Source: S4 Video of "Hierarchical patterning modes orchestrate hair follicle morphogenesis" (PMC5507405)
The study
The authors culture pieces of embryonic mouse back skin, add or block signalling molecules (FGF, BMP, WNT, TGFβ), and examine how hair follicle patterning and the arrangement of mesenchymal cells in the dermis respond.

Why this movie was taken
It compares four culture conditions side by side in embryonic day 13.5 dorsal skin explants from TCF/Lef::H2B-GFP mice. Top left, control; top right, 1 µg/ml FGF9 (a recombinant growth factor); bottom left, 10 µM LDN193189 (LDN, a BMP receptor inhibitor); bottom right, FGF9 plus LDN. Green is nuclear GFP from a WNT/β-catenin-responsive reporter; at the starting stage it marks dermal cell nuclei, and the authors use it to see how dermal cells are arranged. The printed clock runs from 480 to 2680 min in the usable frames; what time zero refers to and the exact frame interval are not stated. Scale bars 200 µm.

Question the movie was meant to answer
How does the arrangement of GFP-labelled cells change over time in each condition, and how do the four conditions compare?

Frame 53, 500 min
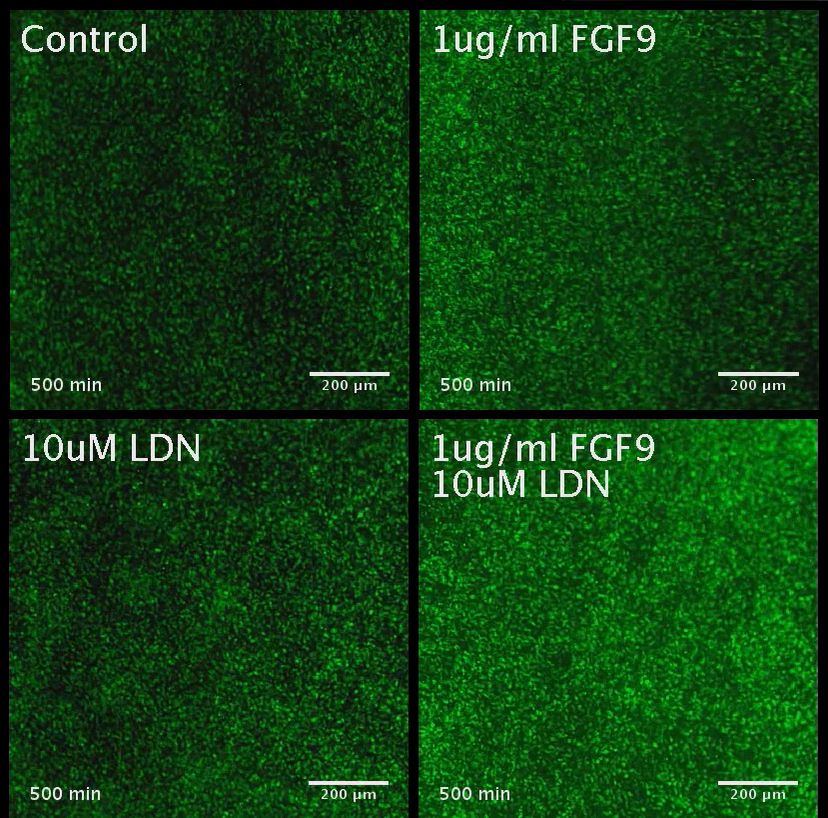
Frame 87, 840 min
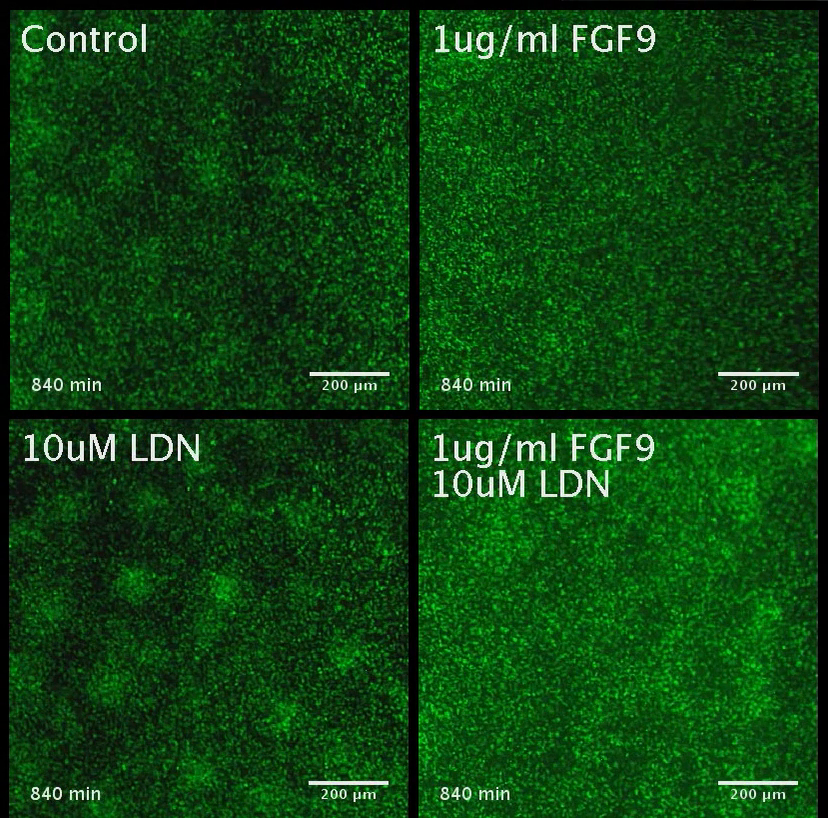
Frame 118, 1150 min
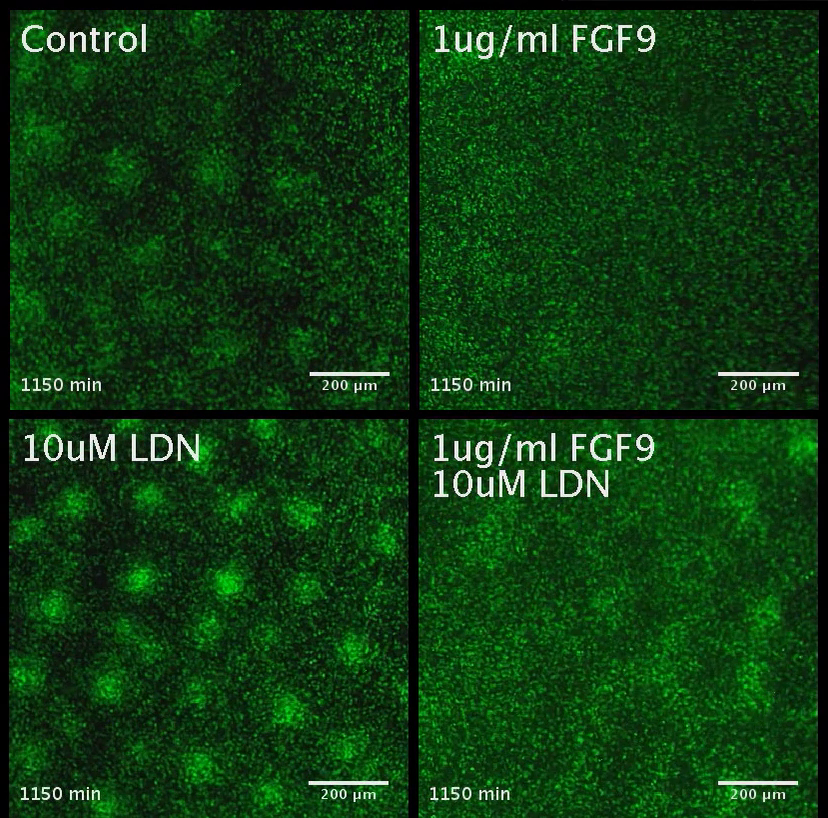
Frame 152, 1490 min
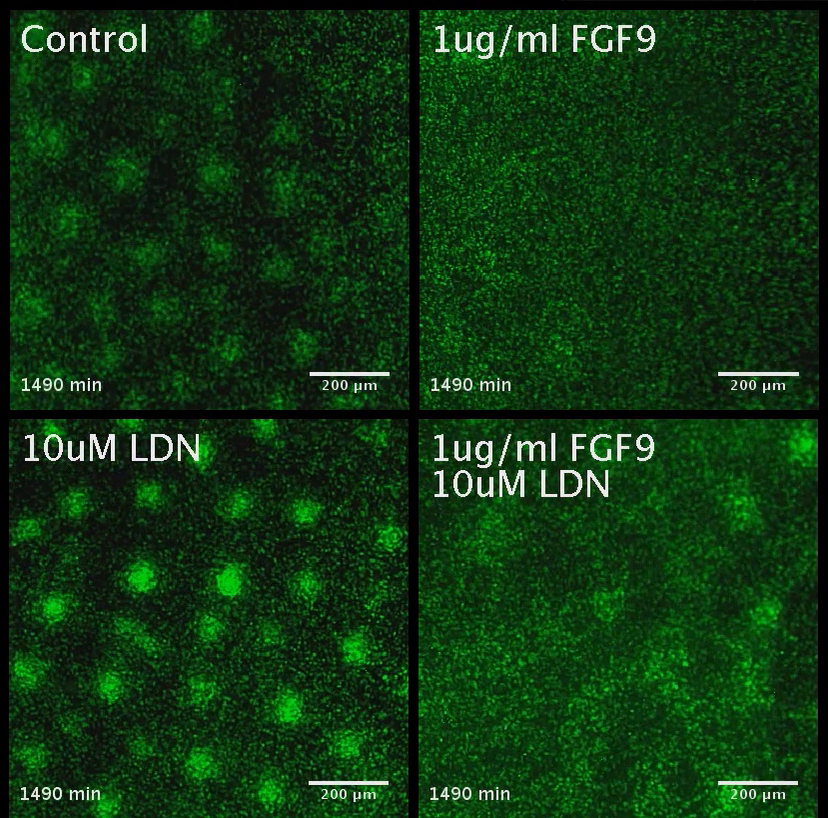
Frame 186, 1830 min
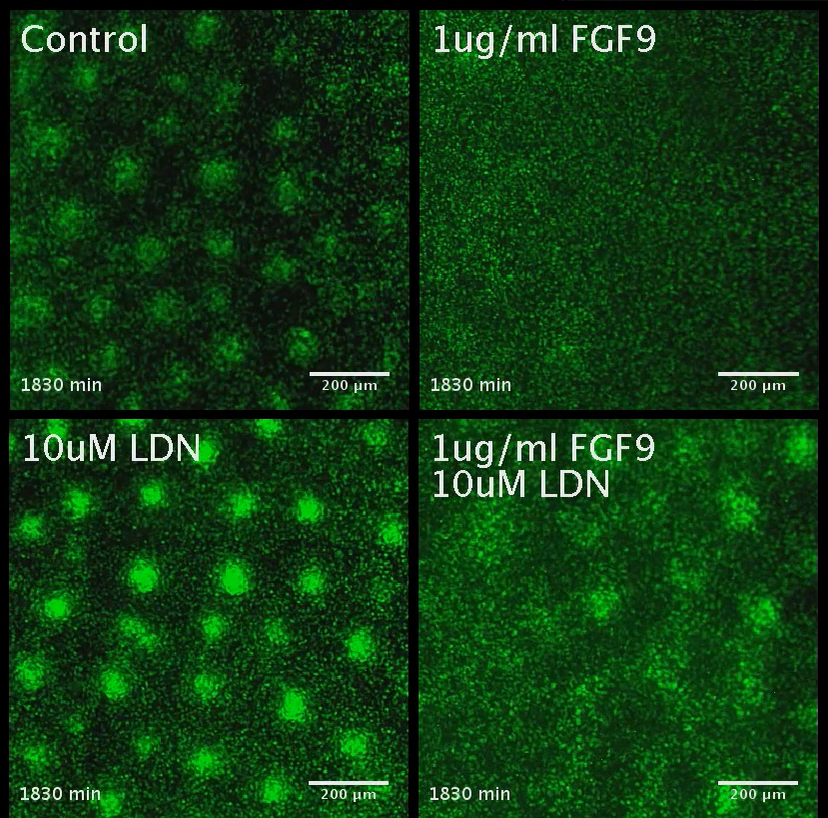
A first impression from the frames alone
The first-formed clusters share a spacing of about 220 µm in three conditions; only control and LDN then fill the gaps. Seen: the first LDN pair is about 220 µm apart, the control's first patches about 230 µm, and the main FGF9 plus LDN sites 205-230 µm. Control and LDN later add clusters between them, bringing nearest neighbours to about 145-155 µm. FGF9 plus LDN shows little comparable gap filling by 2680 min. Inference: there may be a common primary wavelength, unaffected by BMP receptor signalling or FGF localisation, and a separate intercalation step that uniform FGF9 prevents or delays. Only a few founders were measured, so the match could be coincidence.

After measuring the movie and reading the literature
Early skin clusters lack a proven shared spacing
In one explant per condition, the first cell clusters are not shown to share a special spacing, and the FGF9+LDN explant did keep adding clusters near earlier ones, from 8 to 21, later and more widely spaced than in control or LDN skin.

Hair follicle condensates are clusters of dermal cells. The first reader proposed that the first clusters share a spacing near 220 µm in control, LDN and FGF9+LDN skin, and that only control and LDN then fill the gaps. The decisive tests, replicate explants and longer culture, cannot be run on this one movie.

I detected clusters, dated their appearance and measured neighbour distances, with the unpatterned FGF9 panel as noise control. The quoted pairs exist (225 µm control, 235 µm LDN) but are selected. Over the earliest third, medians were 187 µm (12 control sites), 215 (10 LDN) and 219 (7 FGF9+LDN), with overlapping intervals: neither equality nor difference is shown.

A sparse sample of any array looks widely spaced. Against random subsets of their own final sites, LDN founders were wider than chance; control and FGF9+LDN founders at most cuts were not, although a few cuts were borderline and power was low. Early appearance goes with final brightness. Several results favour a shared scale: early autocorrelation near 220 µm, half-maximum founders of 211 and 219 µm in LDN and FGF9+LDN, and S1 control founders at 228 µm. S5 FGF9+LDN, starting at 150 µm, opposes it.

The second half fails in this explant. FGF9+LDN rose from 8 sites at 1280 min to 21 at 2640, and neighbour distance fell from 245 to 186 µm; the stricter threshold gave 2 to 12 sites. Some arose from almost no contrast near earlier sites. Ten of 14 late sites had two or more earlier sites within 250 µm, against 20/24 in control and 17/22 in LDN; inclusion was looser for FGF9+LDN, and no random-position test was made. Filling was later (by 240-535 min against control, depending on definition) and ended coarser, 187 against about 150 µm.

The paper already reports slower patterning (S7), equal control and LDN density (Fig 3B) and no secondary insertion in FGF9+LDN at 72 h (S5B). That concerns a later wave, so it need not conflict with the addition seen here. Insertion of mouse follicles is known. Not all source figures were opened.

Best account (about 70%): asynchronous emergence in all three explants, delayed and coarser in FGF9+LDN. Timing and positions are seen; the cause is untested. What remains new is unreplicated numbers.

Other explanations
1. Common primary wavelength near 220 µm plus an intercalation step that FGF9 blocks (first reader). FOR: example pairs, LDN excess spacing, S1, early autocorrelation, LDN/FGF9+LDN half-maximum agreement. AGAINST: FGF9+LDN went from 8 to 21 sites; control 187 µm; most null tests; S5 150 µm. About 5%. 'Delayed' rather than blocked filling is compatible with the data.
2. A shared early scale near 220 µm without blocked filling. FOR: the same evidence; overlapping intervals. AGAINST: S5, control, null tests. About 15%.
3. Late FGF9+LDN sites are only slow brightening of sites set early. FOR: rho -0.82, looser inclusion. AGAINST: several had contrast 0.1 or less at 780 min and 0.12 or less at 1280. A hidden prepattern below detection cannot be excluded. About 10% as main account.
4. Noise or edge artefact. FOR: two right-edge sites (x about 965). AGAINST: FGF9-only never exceeds 3 peaks. Under 5%.
5. Secondary-follicle insertion explains control and LDN filling. FOR: S5B, 72 h. AGAINST: LDN has 30 of 32 sites by 1280 min; control still rises at threshold 0.5 (12 at 1280, 30 at 1880, 34 at 2430), so late control sites could include some secondaries. Not separable without markers; a possible contributor alongside 1-4.

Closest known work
PMC5507405 (source, opened) is nearest: same experiment; reports the delay, equal control/LDN density and no secondary insertion in FGF9+LDN at 72 h. Left over: unreplicated numbers for birth order and spacing, and late site addition in FGF9+LDN at 1280-2640 min, before the 72 h secondary wave.
PMC8580425 (opened, review): in mouse most dermal cells stay in place, permitting new follicles as skin grows; not tested by FGF9+LDN in passages read.
PMC10692013 (opened, theory): models the system; interfollicle spacing about 200 µm.
PMC10553821 (opened by keyword, no match for spacing or LDN).
PMC6107334, PMC6383868: abstract openings only.

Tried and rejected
Founder medians across thresholds 0.25-0.5: control 173-187, LDN 215-236, FGF9+LDN 219-238. Half-maximum births, first ten: 185, 211, 219; first six: 371, 256, 273, unstable. Autocorrelation: 220 µm early in all three, later 180, 200, 220; it is high-passed and brightness-weighted, and the unpatterned FGF9 panel has 0.14-0.24 of its binned power at 190-230 µm, so not proof. S2 and S3 not used for spacing.

